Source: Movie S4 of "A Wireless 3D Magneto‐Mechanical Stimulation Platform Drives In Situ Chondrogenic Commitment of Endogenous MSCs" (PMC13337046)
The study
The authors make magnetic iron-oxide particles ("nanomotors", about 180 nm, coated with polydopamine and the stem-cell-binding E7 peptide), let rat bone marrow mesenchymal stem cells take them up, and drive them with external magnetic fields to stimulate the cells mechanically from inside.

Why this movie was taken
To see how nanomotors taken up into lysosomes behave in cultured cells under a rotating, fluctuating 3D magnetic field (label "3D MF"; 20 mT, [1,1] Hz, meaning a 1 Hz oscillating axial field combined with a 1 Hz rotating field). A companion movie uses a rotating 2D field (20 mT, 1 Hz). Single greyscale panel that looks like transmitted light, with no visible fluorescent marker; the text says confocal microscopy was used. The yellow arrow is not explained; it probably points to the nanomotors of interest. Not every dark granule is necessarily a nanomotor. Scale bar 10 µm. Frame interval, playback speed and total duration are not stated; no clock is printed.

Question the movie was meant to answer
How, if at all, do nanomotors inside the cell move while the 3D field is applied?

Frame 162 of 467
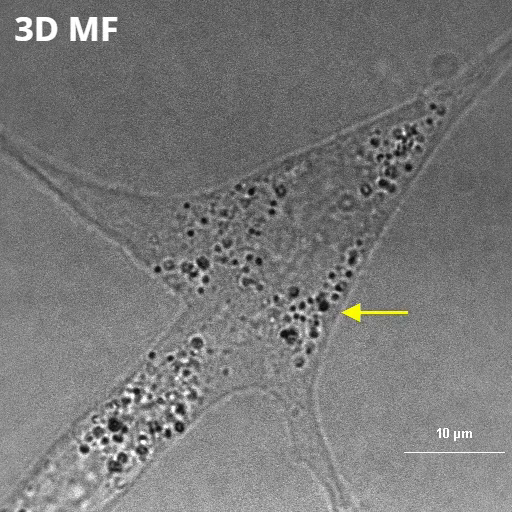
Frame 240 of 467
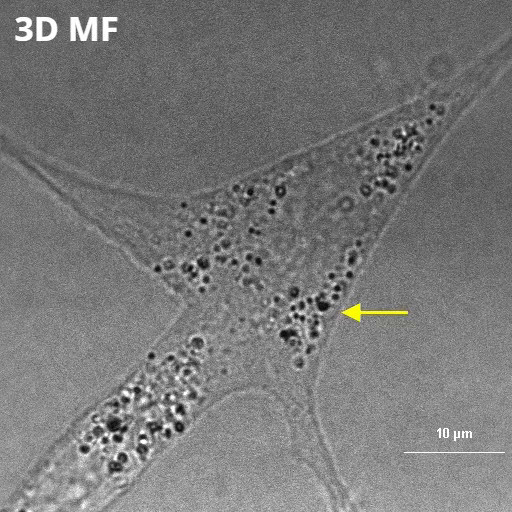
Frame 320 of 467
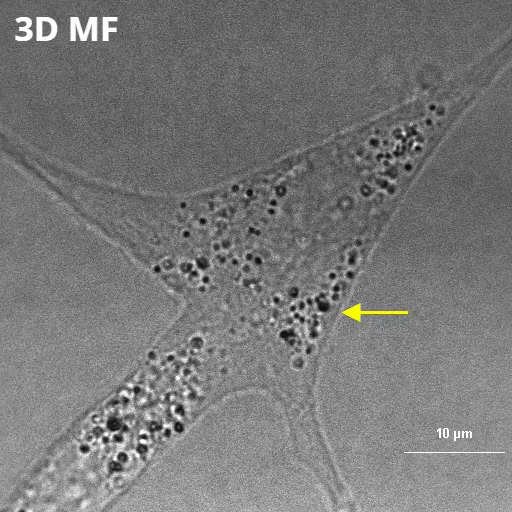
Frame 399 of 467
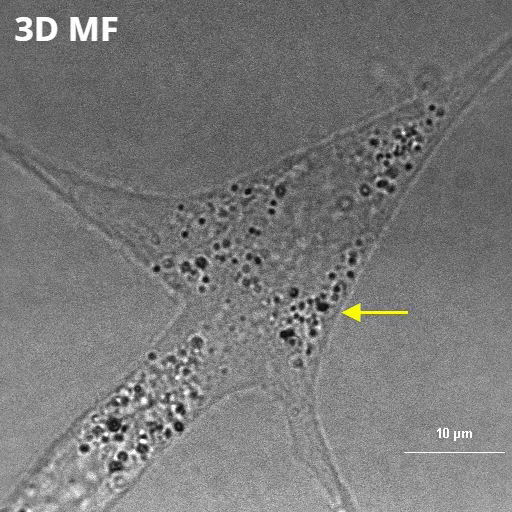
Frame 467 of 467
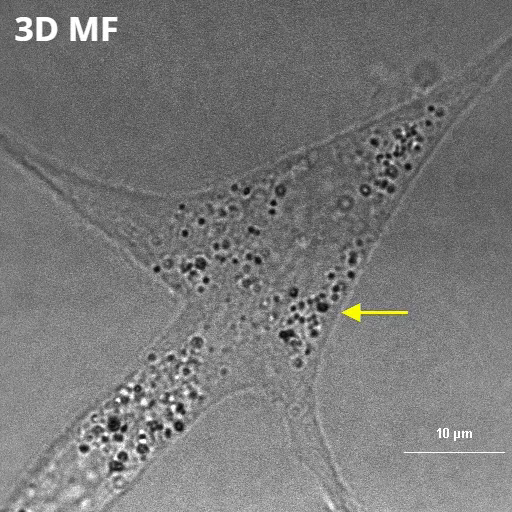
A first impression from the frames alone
One site goes dark and steady, then abruptly starts to beat and beats more strongly near the end. In the kymograph this site shows little or no beat early on. It darkens from about frame 170 and stays dark and steady from about 183 to 212, roughly four beats. The darkness ends abruptly and a fine periodic pattern follows, faint at first and clearest after about frame 390. The notes treat the responding granules as a fixed set, but this trace suggests that a lysosome can join it. Inference: a loaded lysosome may arrive or tilt into focus, stay locked by a tether or neighbour, then break free and follow the field. Release of a tether by repeated torque would be a new mechanical event. A beating neighbour drifting onto the sampled line would look the same.

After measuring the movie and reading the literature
Beating granule slides across the sampled line
A granule that seemed to wake up and start beating had already been beating from the start of the film; it slid about 0.8 micrometres across the line being watched, and its beat became too weak to detect for about three beats on the way.

One test came out against my first account, so it goes first. I had said this granule beats throughout. In frames 173-201 it does not measurably do so: the beat in a box that follows it is no larger than in a static copy moved along the same path, while six of six reference granules beat in the same frames. A measure less dependent on timing leaves room for a beat of 0.10-0.15 px, about half the usual one, so the beat is reduced and may or may not have stopped. The larger beat I had quoted for 184-212 can be produced by two to five abrupt steps in 0.3-4.9% of simulations.

The first reader's main claim still fails. The site on the kymograph does darken at about 180-211 and show a beat afterwards, but it is not a quiet lysosome joining the responders. One granule, followed in two dimensions, sits to the left of the line until about frame 168, comes into focus, and slides about 8 px, roughly 0.8 µm, across it by frame 220. It was beating before: 14 of 14 overlapping windows before frame 167 show the 7.57-frame beat above the static level, with a side-to-side amplitude of 0.18-0.28 px. Followed, its late beat (4.5-4.9) is about the same as its early beat (4.3-4.7); only the fixed pixel makes it look new. That the stronger line signal comes from the granule's edge is inferred.

The quiet spell is not special to the dark episode. The same granule dips again at 287-309 and 353-375, and two of six references dip occasionally. Being held and then released during transport is not excluded, but the granule was travelling in that interval, and focus, stepping and a change of timing would weaken the measured beat in the same way. This is one granule in one cell, with no field-off movie, so cause is untested.

In the 2D-field movie S3, no clear switch was found. S1 and S2 show free particles without cells. The paper describes bouncing nanomotors and faster lysosome movement, with no release event in the passages read; its figure images could not be opened. The nearest known work is magnetic endosomes that both oscillate with a field and travel along microtubules (PMC2850365). What is left as new is at most a weakened, re-timed beat during one run.

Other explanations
1. A silent granule joins the responders (first reader's headline). Against: it beats in 14 of 14 windows before frame 167. Probability 0.02. 
2. Held, then released: a granule that was already beating is held for about 3 beats during its run and then resumes. For: ratio 1.03-1.17 in 173-201 while 6 of 6 references beat. Against: the granule is travelling, not fixed, in that interval; quiet spells recur at 287-309 and 353-375 without any dark episode; two of six references also dip below 1.21 (1/41 and 3/41 windows); a 0.10-0.15 px beat with shifting timing is not excluded. Probability 0.08. 
3. The late beat belongs to a neighbour. After about 215 the granule touches a dark spot at (168,395) that was present from the start, so identity late in the film is less certain. Probability 0.03. 
4. Whole-field drift or flicker: background ratio 0.93-0.99, 400 non-beating places reach at most 1.26. Probability <0.01.

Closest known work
Nearest: PMC2850365 (opened in part): late endosomes loaded with magnetic nanoparticles oscillate with an applied field (1 Hz example) and are also carried along microtubules by motors. Same: field-driven oscillation plus transport of loaded endosomes. Differs: chains in PC3 cells, angular microrheology. Left as new: at most a weakened beat during one run, n = 1. 
PMC11304332 (opened in part): endosomes alternate pause and run with discontinuous rotation linked to motor exchange; no magnetic driving. 
PMC9512794 (opened in part): phagosome translation and rotation tracked together, with magnetic pulling. 
PMC10916606 (opened in part): lysosome-targeted particles under a rotating field; no beat onset in the passages seen. 
PMC4728338 (abstract only): synchronous and asynchronous rotation of magnetic wires in living cells.

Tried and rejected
My own earlier claim of a beat through the whole steady interval: withdrawn. In the earlier injection test the two measures also disagreed: the real 0.38 px exceeded what a 0.40 px injected beat usually gives (95th percentile 0.33) while the real box ratio of 1.94 was below that of a 0.25 px beat (2.16-2.73), a sign that steps inflated the x amplitude. Fixed-pixel amplitude as a response measure: rejected, it rises as the granule's edge arrives. Peak darkness as a beat signal: depends on focus. Left-edge position: control frequencies as large as the beat in most intervals. Census of on/off switching: 7 of 20 sites in S4 and 5 of 15 in S3 beat in all windows; the rest dip near threshold or are weak, so true brief pauses in weak sites cannot be excluded. Literature search on torque releasing a lysosome tether: nothing close.

